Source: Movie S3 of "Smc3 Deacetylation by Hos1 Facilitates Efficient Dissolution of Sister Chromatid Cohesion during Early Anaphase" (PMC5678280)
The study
The authors use budding yeast to ask how cohesin, the ring complex that holds sister chromatids together, is regulated in anaphase. They deplete cohesin regulators, such as the deacetylase Hos1 or Wpl1, with an auxin-inducible degron and follow chromosomes in living cells.

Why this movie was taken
It shows a wpl1-aid cell, for comparison with wild-type and Hos1-depleted cells. Cells were released from G1 arrest into medium with 0.5 mM auxin (NAA) to deplete Wpl1. Blue is histone H2B (Htb2-CFP), marking chromosomes. Red is mCherry on both Spc42 (spindle pole bodies) and Myo1 (myosin ring at the bud neck), so these two share one colour. Single panel; z sections projected to 2D; 25°C. Frames are 2 min apart (32 frames, about 62 min); no clock is visible in the frames seen. Parts of neighbouring cells may be in view. No scale is given for the movie.

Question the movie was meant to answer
How do the chromosomes, spindle poles and myosin ring behave over time in a cell depleted of Wpl1?

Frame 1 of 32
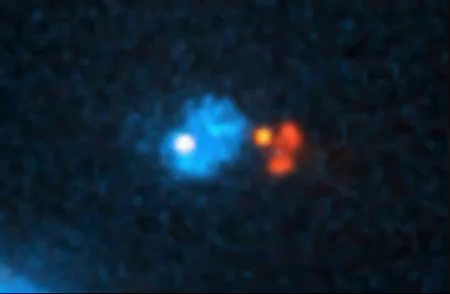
This budding yeast cell has duplicated its spindle poles and built a short bipolar spindle, but has not yet divided its chromosomes, so it is probably in metaphase or close to it. The H2B-marked chromatin is one undivided mass. One compact Spc42 focus lies over it, and a second sits just beyond its edge, facing the bud neck. Myo1 appears as two spots beside that second focus, as expected for a ring at the neck seen nearly side-on; the shared mCherry means these identities rest on position and shape. The nucleus is thus close to the neck with its spindle pointing through it, probably from the mother side, although the cell outlines are not visible.

In yeast generally, cohesin rings hold sister chromatids together against spindle pull until separase cleaves their Scc1 subunit. The spindle then elongates through the neck, and after mitotic exit the Myo1 ring contracts as the cell divides. Wpl1 promotes release of cohesin from DNA without cleavage, and Smc3 acetylation, which Hos1 reverses, protects cohesin from that release. The experiment asks whether losing Wpl1 alters how chromosomes separate and follow the poles in anaphase. Depletion itself cannot be seen here, and this frame shows no segregation defect, because segregation has not begun.

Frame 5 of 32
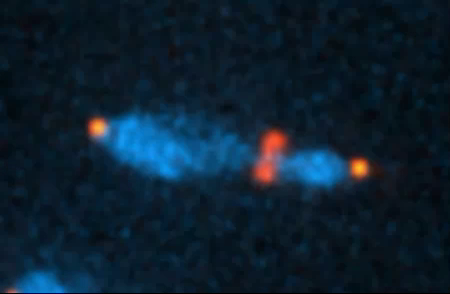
The cell has entered anaphase, and its elongating spindle is drawing chromatin through the bud neck. The poles stay close for the first 2 min or so, then separate to roughly three times their starting distance by 8 min, one crossing the neck while the other retreats. This abrupt switch probably marks separase cleaving enough cohesin for sisters to yield, with spindle microtubules sliding apart; neither process is labelled.

The H2B mass first stretches between the poles, then a small portion enters the bud behind its pole and grows as more arrives. Chromatin on the presumed mother side remains much larger, with a fainter tail reaching the neck. Probably many bud-bound chromosome arms are still trailing. Residual cohesion or catenation could slow them, but arms also trail centromeres in normal anaphase, so this is not yet evidence of a Wpl1-dependent defect.

The Myo1 spots keep their spacing, so the ring has not contracted and the neck remains open to chromatin.

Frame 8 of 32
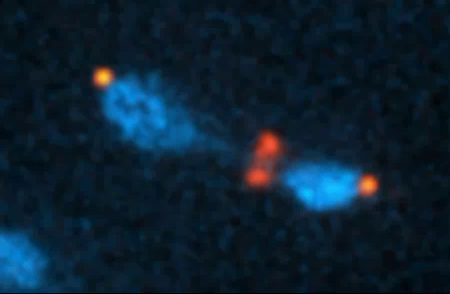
The cell has moved most of the bud's share of chromatin through the neck, and spindle elongation has slowed. The poles gain only about 8% in separation over these 6 min, after the roughly threefold gain before. In budding yeast generally, a fast then slow anaphase is usual, so slowing alone does not indicate resisting chromosomes.

Chromatin keeps moving after the poles slow. The bud's H2B mass becomes larger and brighter and by 14 min holds a little over two fifths of the total signal. The mother's tail thins, but the two masses are not yet cleanly parted: a faint H2B thread still crosses the neck, at roughly a tenth of the brightness of the mother mass, and at 14 min it tapers from the mother mass toward the bud. This fits trailing arms or late-segregating chromosome XII rDNA. In budding yeast, sisters separate gradually from centromere to telomere and stretch where residual cohesion, partly from cohesin that escaped separase, still holds them (PMC2938479). The thread alone does not show that Wpl1 loss adds to this.

The mother pole swings sideways with its chromatin, perhaps pulled or pushed by astral microtubules. Myo1 spots remain well separated, so ring contraction has not visibly begun.

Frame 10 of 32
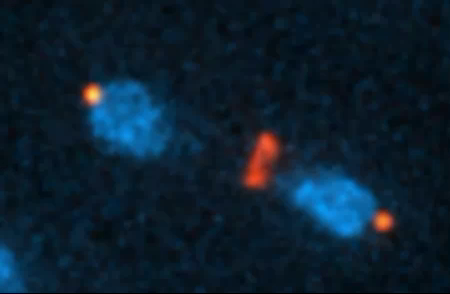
The spindle picks up speed again while the last trailing chromatin crosses to the bud. The poles gain about a tenth in separation over 4 min, roughly twice the pace of the previous 6 min, so elongation had paused rather than settled into a steady decline. Microtubule sliding in the midzone probably drives it; easing resistance as the last sisters part is one possible reason for the change, though tilt in depth could contribute.

On the mother side, the tapered H2B strand withdraws and the mass becomes rounder. The faint thread through the neck is barely above background at 16 min and gone by 18 min, leaving only a wisp beside the mother mass. The bud mass turns with its pole and looks broader and dimmer, with a short tail toward the neck, yet its total H2B signal rises by nearly a fifth while the mother's falls by about a seventh. The two masses now carry nearly equal signal. More chromatin arriving and spreading explains this better than decondensation, so Wpl1 depletion has not visibly blocked bulk segregation here.

Myo1 now forms a more continuous bar of unchanged length: perhaps more myosin or a different tilt, but not contraction.

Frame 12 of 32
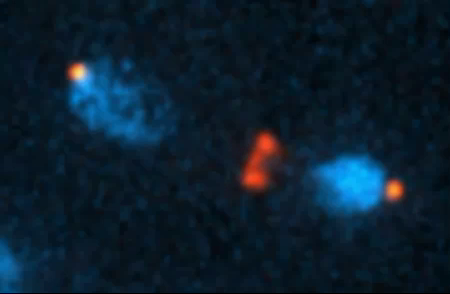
The spindle is still pushing its poles apart at 22 min, and the bud's chromatin has now followed its pole clear of the neck. The poles gain about 6% in separation over 4 min, mostly in the first 2 min. Slow anaphase B continues, so mitotic exit has probably not yet dismantled the spindle midzone.

The bud's H2B tail, still near the neck at 20 min, is gone by 22 min, leaving a compact, brighter mass and a clear gap. Its total signal hardly changes, so it brightens by gathering chromatin already in the bud, as expected of late arms being reeled in. In budding yeast, condensin helps stretched sister chromatids recoil after they part (PMC2938479); it is not labelled here.

The mother mass becomes broader and patchy and loses about a tenth of its total signal. Its opposite change argues against simple bleaching; the chromatin may be loosening, but rotation or depth would more easily account for lost signal. No bridge is visible, so bulk segregation looks complete.

Myo1 returns to two spots with a thinner link at unchanged spacing, so the earlier continuous bar was probably ring tilt or focus, and contraction has not started.

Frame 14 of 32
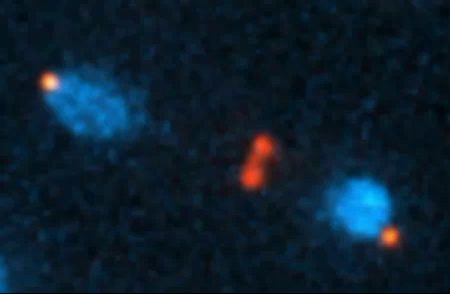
The spindle is still elongating late in anaphase, carrying both chromatin masses farther from the neck. The poles gain about 10% in separation between 22 and 26 min, somewhat more than in the previous 4 min, so anaphase B shows no sign of stalling. The bud pole swings sideways first, then the mother pole moves outward. Midzone sliding probably supplies the lengthening, while astral microtubule contacts with the cortex may steer the poles. Astral pulling could also add to the separation.

Each H2B mass follows its Spc42 focus, as expected if the centromeres remain tethered to the poles. The bud mass becomes rounder. The mother mass regains signal and becomes more even at almost the same spread, which favours depth or rotation over loosening as the cause of its patchiness at 22 min. By 26 min the two masses carry equal total H2B signal, as expected of an even division. The mother's looks dimmer because it is spread over about a third more area, probably in a larger nucleus. No bridge is visible.

The Myo1 spots move slightly closer, mainly by 26 min. This could be the start of contraction, but the change is small enough to be ring tilt.

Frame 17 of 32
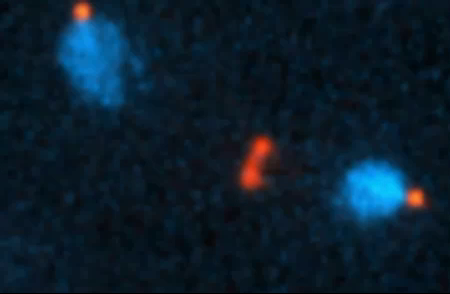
The spindle approaches its full length and may now be bending or coming apart, as expected near mitotic exit. The poles gain only about 5% in separation by 30 min, then lose about half of that by 32 min as the mother pole swings sideways. A straight line between the Spc42 foci ran through the Myo1 ring at 26 min but clearly misses it at 32 min, when a path from pole to pole through the ring would have to turn by about 30 degrees. The poles can no longer be joined by a straight spindle through the neck. Microtubules are unlabelled, so a buckled spindle and a broken midzone look the same here. Astral microtubules probably swing the poles along the cortex.

Both H2B masses turn behind their poles and stay on the outer side of the neck with no bridge, so centromere tethering apparently persists and segregation remains complete.

The Myo1 spots stay close to their 26 min spacing, so sustained contraction is still not visible.

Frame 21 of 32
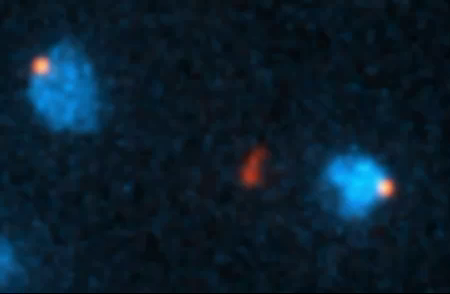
The cell is probably leaving mitosis: its Myo1 ring begins to contract, and soon after its spindle appears to give way. The mother pole first swings back, so by 36 min a line between the Spc42 foci passes closer to the ring and the poles reach their greatest separation, about five times the starting value. This favours a bent but intact spindle at 32 min. Between 38 and 40 min both poles suddenly move inward, the bud pole more, and lose about 8% of their separation. With little bend apparent, midzone breakdown probably explains this better than buckling, though tilt in depth is possible.

The Myo1 signal starts falling by 34-36 min, is visibly shorter at 38 min and retains only about a third of its 32 min value at 40 min. The Spc42 foci stay bright, so bleaching alone is unlikely. The ring therefore starts to fade and shorten before the poles draw in. In other yeast cells the spindle usually disassembles before the Myo1 ring constricts (PMC4957831), so the midzone may have broken before this retreat and the poles moved later; unlabelled microtubules leave that open.

The bud's H2B mass becomes indented and its pole now overlaps its edge, perhaps as outward pull relaxes. Both masses remain separate, with no bridge to obstruct closure.

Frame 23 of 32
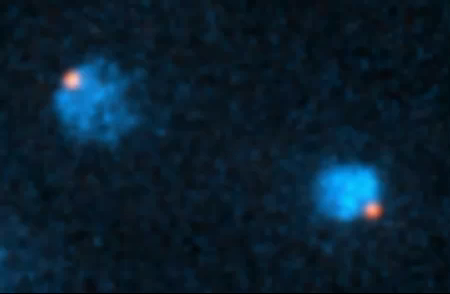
The cell completes Myo1 ring contraction and is probably now dividing its cytoplasm, with its chromosomes well clear of the closing neck. The shortened ring collapses to one compact spot near its centre by 42 min, and the spot is gone at 44 min. Because Spc42 stays visible, the loss probably reflects closure and Myo1 disassembly rather than bleaching. Membrane sealing and septum formation cannot be seen.

The poles lose only about 2% of their separation by 42 min, then another 8% by 44 min, chiefly as the mother pole moves inward. This strengthens the case for midzone breakdown. The bud pole swings mainly sideways and its H2B mass loses its indentation, so that shape was transient.

The mother chromatin looks more mottled, with a ragged edge, but it does not spread: its overall extent is unchanged, so decondensation is not shown. The bud mass stays compact and bright. No bridge is visible during closure, so Wpl1 depletion has not visibly uncoupled cytokinesis from segregation.

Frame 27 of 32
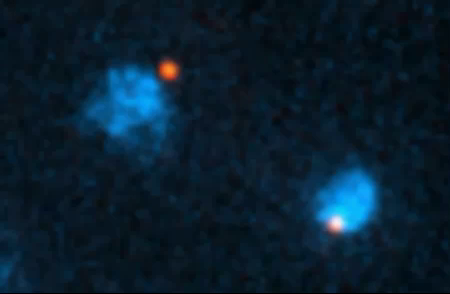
The two daughters now move their spindle poles independently, as expected once the midzone is gone and the neck has closed. The poles keep their separation until 46 min, then come together by about 30% by 52 min, far more than spindle tilt or bending would readily explain, which strengthens the case for spindle disassembly. The bud pole goes first, sweeping about a quarter turn around its nucleus between 46 and 50 min. The mother pole drifts slowly, then leaps between 50 and 52 min from the outer side of its chromatin to the side nearer the bud. Neither pole points straight at the old neck yet.

The mother's H2B mass follows only part of that leap, leaving wispy chromatin behind, so cytoplasmic microtubules are probably pulling the pole and turning the nucleus. In haploid yeast generally, the next bud often forms beside the old neck, so this may be early G1 reorientation.

The mother chromatin stays patchy, but its extent and total signal are steady and match the bud's total, so the bud looks more compact mainly because similar chromatin fills less area. No bridge or Myo1 ring reappears, so the division looks complete despite Wpl1 depletion.

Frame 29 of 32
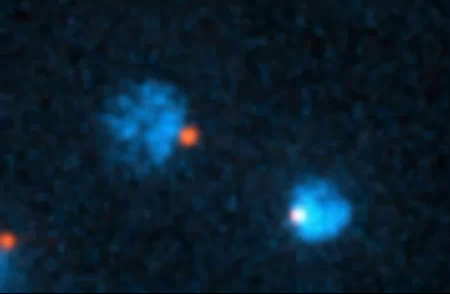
Both daughters are now turning their nuclei so that the spindle poles face the old division site, consistent with early G1 reorientation. The poles lose about a fifth of their separation by 54 min and about another quarter of what remains by 56 min, ending roughly 40% closer than at 52 min. The mother pole leads, sweeping around the edge of its chromatin in both steps until it almost faces the bud. The bud pole turns more gradually, by about 20-25 degrees in each step. Its larger shift by 56 min comes mainly because the whole bud nucleus moves inward with it.

The H2B masses close in by only about half as much as the poles. The poles therefore approach partly by swinging around their nuclei and partly by being carried with them. Cytoplasmic microtubules are probably pulling from cortex near the old neck, perhaps via Kar9 and Myo2 or dynein, although movement of the bud nucleus as a unit could also be whole-cell movement.

The bud mass rounds up, so its earlier taper was probably transient stretching. Mother chromatin stays patchy without spreading further. No new Myo1 ring marks a next bud site yet.

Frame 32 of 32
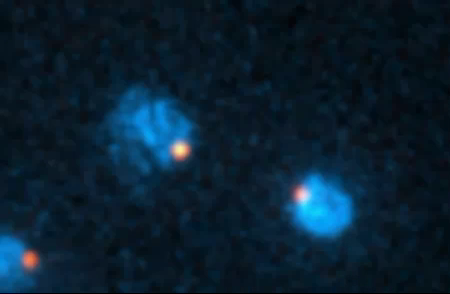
The two daughters have settled into separate interphase-like states, with their poles held on the neck-facing sides of their nuclei. Pole separation holds until 58 min, dips by about 13% at 60 min and mostly recovers by 62 min, so the steady approach has ended but the new orientation lasts. Both poles stay within about 30 degrees of the line joining the two nuclei, and the bud pole completes its turn, pointing almost straight at the mother by 60 min. The mother pole makes the largest excursion between 58 and 60 min, and its chromatin mass moves the same way by more than half as much, so much of that step is the nucleus moving. Growing and shrinking cytoplasmic microtubules probably tug on each pole to produce the jitter.

The H2B masses stay apart. The mother's is streaky but no larger than before, and its total signal remains close to the bud's. Its dimmer look therefore fits similar chromatin in a larger nucleus and is not evidence of decondensation.

Each daughter shows one Spc42 focus and no new Myo1 ring, consistent with G1. This Wpl1-depletion movie therefore ends with no visible bridge or block to division; subtler delays would need many cells compared with wild type and Hos1 depletion.

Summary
This yeast cell divides its chromosomes by releasing sister cohesion, pulling chromatin behind its spindle poles, then closing the Myo1 ring. At 0 min one H2B mass sits on a short spindle near the neck. Anaphase begins within a few minutes, and the poles part roughly threefold by 8 min as chromatin threads into the presumed bud. Elongation then nearly pauses until 14 min while trailing chromatin catches up, and resumes as a faint thread through the neck disappears by 18 min. Both masses are clear of the neck by about 22 min and carry nearly equal H2B signal. Pole separation reaches about five times its starting value by 30–36 min. Myo1 begins to fade by about 34–36 min, shrinks to a spot by 42 min and is gone at 44 min; the poles draw inward from 40 min, so mitotic exit probably links midzone breakdown to ring contraction. From 46 to 56 min each pole swings round its nucleus toward the old division site, probably pulled by cytoplasmic microtubules, and stays there. By 62 min each daughter has one Spc42 focus and no new ring, consistent with G1.

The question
This movie largely describes the behaviour but only partly tests Wpl1's role. Chromosomes separate into two equal masses; a faint thread links them in frames 6–8, is barely detectable in frame 9 and is gone in frame 10. The poles show fast elongation, a near-pause, slower renewed elongation, a late retreat and post-division reorientation (frames 1–20, 21–23, then 24–32). The Myo1 ring stays open until chromatin has cleared and contracts mainly in frames 20–22. Two companion movies, taken by file order as wild type and Hos1-depleted, offer one cell each, and equal frame intervals are assumed. From bud pole crossing the neck to ring loss takes 19 intervals here (about 38 min) and about 20 in the presumed wild type. The chromatin thread clears about 6 intervals after crossing here, against 8–9 in the presumed wild type. In the presumed Hos1-depleted cell it lasts over 20 intervals and the ring is still present after about 50. This Wpl1 cell therefore resembles the presumed wild type, but one cell per condition cannot exclude a small delay, and Wpl1 loss is not itself shown.

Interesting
1. The mother's chromatin is dimmer and patchier than the bud's, yet from frame 14 the two carry nearly equal total H2B signal, and the mother's extent stays constant (frames 14–32). Similar chromatin in a larger mother nucleus explains this better than unequal decondensation, and the companion cells also have brighter bud chromatin. I am fairly confident of the equality, within partial saturation of the bud signal, but not of nuclear size. A nuclear-envelope marker with 3D H2B volume in many cells would test it.

2. Myo1 signal falls and the ring shortens before the poles draw inward (frames 18–21), and the presumed wild-type cell shows the same order. In other yeast cells the spindle usually disassembles before the ring constricts (PMC4957831), so pole retreat may lag midzone breakdown, or the closing neck could help sever the spindle. The order is fairly clear, but causality is not. Labelled tubulin, in cells with and without a contractile ring, would separate these.

3. The poles swing toward the old division site at different times, the bud's first, while the mother's turns faster and gets there sooner (frames 24–29). This suggests separate microtubule pulling toward the next bud site. I am fairly confident of independent movement, but less so of the target. Imaging tubulin with a polarity marker, in *kar9* or dynein mutants, would test it.

